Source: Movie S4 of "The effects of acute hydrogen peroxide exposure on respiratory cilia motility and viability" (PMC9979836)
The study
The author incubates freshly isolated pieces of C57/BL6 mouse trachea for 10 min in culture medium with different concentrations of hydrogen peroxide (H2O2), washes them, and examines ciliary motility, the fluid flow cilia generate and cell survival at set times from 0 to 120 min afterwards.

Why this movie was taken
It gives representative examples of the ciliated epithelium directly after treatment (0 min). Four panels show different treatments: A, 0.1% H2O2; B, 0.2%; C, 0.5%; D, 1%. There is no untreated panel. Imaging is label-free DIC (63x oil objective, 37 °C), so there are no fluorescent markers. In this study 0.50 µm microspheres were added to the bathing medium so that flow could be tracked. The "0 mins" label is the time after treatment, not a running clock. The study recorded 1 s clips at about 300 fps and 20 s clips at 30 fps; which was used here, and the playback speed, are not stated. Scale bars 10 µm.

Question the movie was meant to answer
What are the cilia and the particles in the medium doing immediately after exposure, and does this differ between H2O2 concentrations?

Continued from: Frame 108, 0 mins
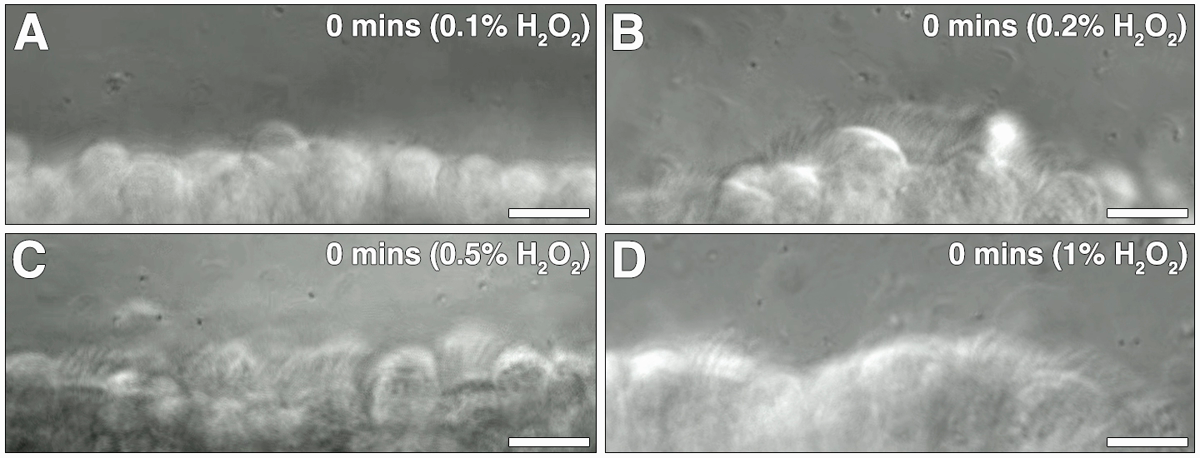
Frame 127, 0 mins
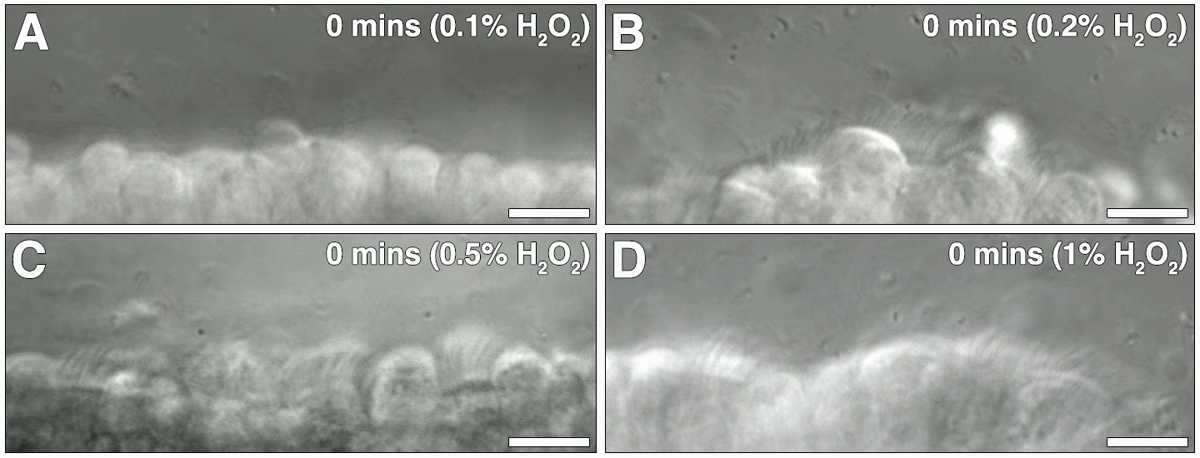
The cilia remain stalled at 0.2%, 0.5% and 1% H2O2, with the curved shafts holding their posture. At 0.1% the wedge beside the domed cell brightens about three times early in the interval. It then seems to pause, but particles in that bath freeze too, because images of this panel are repeated, so the pause says nothing about the cilia.

At 0.5%, one particle rises slightly, then moves nearly 2 µm toward the ciliary tips and stays sharp, while its neighbour shifts less than a micron sideways and then vanishes. A third, farther along the epithelium, fades early while the first two are still crisp. Because these losses are staggered and one particle never blurs, independent diffusion in depth explains them better than a shift of the whole focal plane.

The third particle also drifts about a micron toward the epithelium, so two of the three share a direction. The nearest neighbour does not follow and none is swept along the surface, so this gives little support for a ciliary current. Cell tops remain intact at every dose.

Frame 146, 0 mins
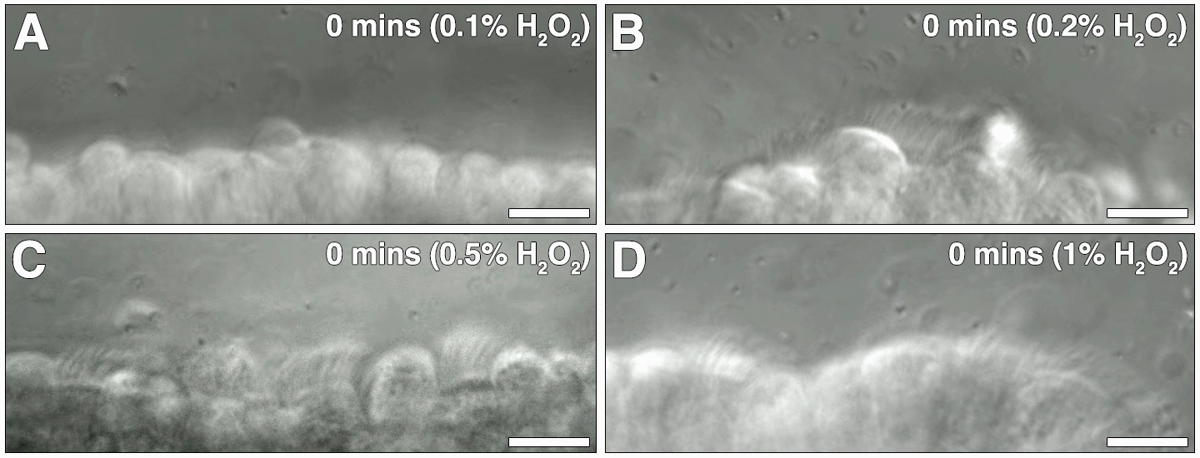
The cilia remain stalled at 0.2%, 0.5% and 1% H2O2, with tufts keeping their curvature. At 0.1% the pale wedge beside the domed cell brightens and fades at least twice more and the dome rocks as before, so the local beating there has not stopped.

At 0.5%, the lower particle moves about 1.2 µm toward the ciliary tips, mostly late in the interval, and softens as it arrives. A second particle, higher and farther along, first rises about a micron, sharpens, then falls back to near its starting height. In the later part both move toward the epithelium by a similar amount, so a weak bath drift cannot be excluded. But they moved oppositely before that, and neither travels steadily along the surface, as cilia-driven transport would require. Brownian motion remains the simpler explanation.

The bright rounded body at 0.2% changes outline but recovers it in between, so I would not call that blebbing or rupture. Cell tops remain intact at every dose.

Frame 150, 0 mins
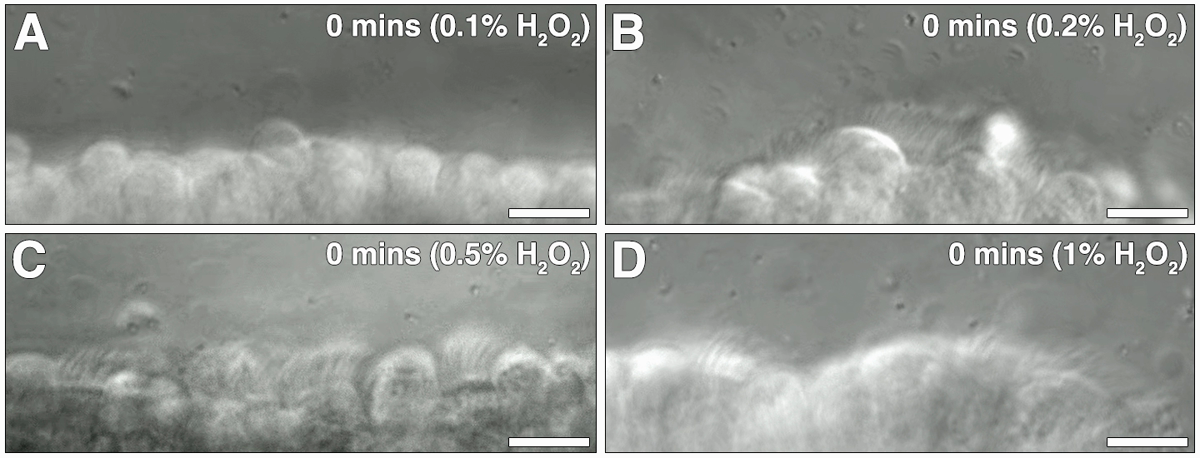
The cilia remain stalled at 0.2%, 0.5% and 1% H2O2, with the fan of shafts between the bulging cells at 0.5% holding its spread. At 0.1% the wedge beside the domed cell brightens once more and fades, with the dome swaying, so that patch is still moving as the movie ends.

At 0.5%, a particle above the fan changes gradually from a faint, blurred ring to a compact spot. The lower particle nearby stays visible and shifts less than about a micron, and the shafts keep their clarity, so the first particle has probably diffused into focus without the focal plane moving.

A larger pale body, roughly 5 µm across, also hovers several microns above another 0.5% tuft. It should diffuse more slowly than a microsphere, so drift would be easier to notice, yet it barely moves along the epithelium. Unless mucus or cilia tether it, this adds support for little or no propulsion. Its outline varies, partly because small particles wander along its lower edge; I cannot tell whether it is debris or shed cell material. Attached cell tops remain intact.

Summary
Mouse tracheal multiciliated cells normally move fluid when ATP-driven dyneins bend their axonemes in coordinated strokes. Here, just after 10 min in H2O2, that pump is off at every dose, but the motors are not all silent. At 0.2%, 0.5% and 1%, attached cilia hold the same curvature throughout. At 0.1%, where single cilia are unresolved, a patch of surface beside one domed cell flashes rhythmically, about 27 cycles over the 150 frames, and the dome rocks sideways by about 0.25 µm in step. Flanking patches flicker at other rates, and bulges farther away do not. Unresolved cilia on a few cells therefore probably still beat, each cell to its own rhythm. Particles everywhere spread as diffusion predicts. If they are 0.5 µm spheres, each frame is roughly 1/40–1/30 s, so playback is near real time (four to five seconds in all) and the main patch cycles about five or six times a second. A faster beat sampled too slowly could look the same. No cell top visibly ruptures. Dynein or axoneme oxidation and ATP depletion both remain possible causes; stillness alone does not show death.

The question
Immediately after exposure, cilia are present but stalled at 0.2%, 0.5% and 1%; the fan of shafts between bulging cells at 0.5% is the clearest example. At 0.1% most of the surface looks quiet, but a stretch of roughly 25–30 µm around the domed cell still moves rhythmically. Particles jiggle without streaming at all four doses: any common drift is no more than about 0.02 µm per frame. In the study's sham-treated movie, cilia shimmer along the surface and particles move about 0.4–0.9 µm per frame. So flow is lost at every dose, and ciliary motion is lost fully at 0.2% and above but not quite at 0.1%. One field per dose and no untreated panel within this movie leave the size of that difference, and very weak flow, unsettled.

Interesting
1. A few cells at 0.1% seem to keep beating, at different rates, while the bath stays still. They may be survivors of a graded injury, too few and too uncoordinated to move fluid. I am confident of the rhythm, less so of its true frequency. Recording at 300 fps with a viability dye would test whether the beating cells are the healthier ones.

2. Neighbouring cilia stop in similar curved postures, especially at 0.5% and 1%. Dyneins may have stopped at a common beat phase, or the axonemes may have relaxed to a resting shape. I am confident of the alignment, not its cause. High-speed imaging during H2O2 addition, then ATP reactivation of permeabilised cilia, would help separate motor damage from energy loss.

3. Cell tops bulge, rounded bodies sit at the surface at 0.2% and in the medium at 0.5%, and thin curved forms float above the 0.2% epithelium. This could be oxidative swelling, extrusion and some shedding of cilia, or dissection damage, mucus and defocused debris. Confidence is low, as neither blebbing nor shedding was seen happening. Compare untreated tissue, using a membrane dye, propidium iodide and acetylated tubulin staining of the medium.

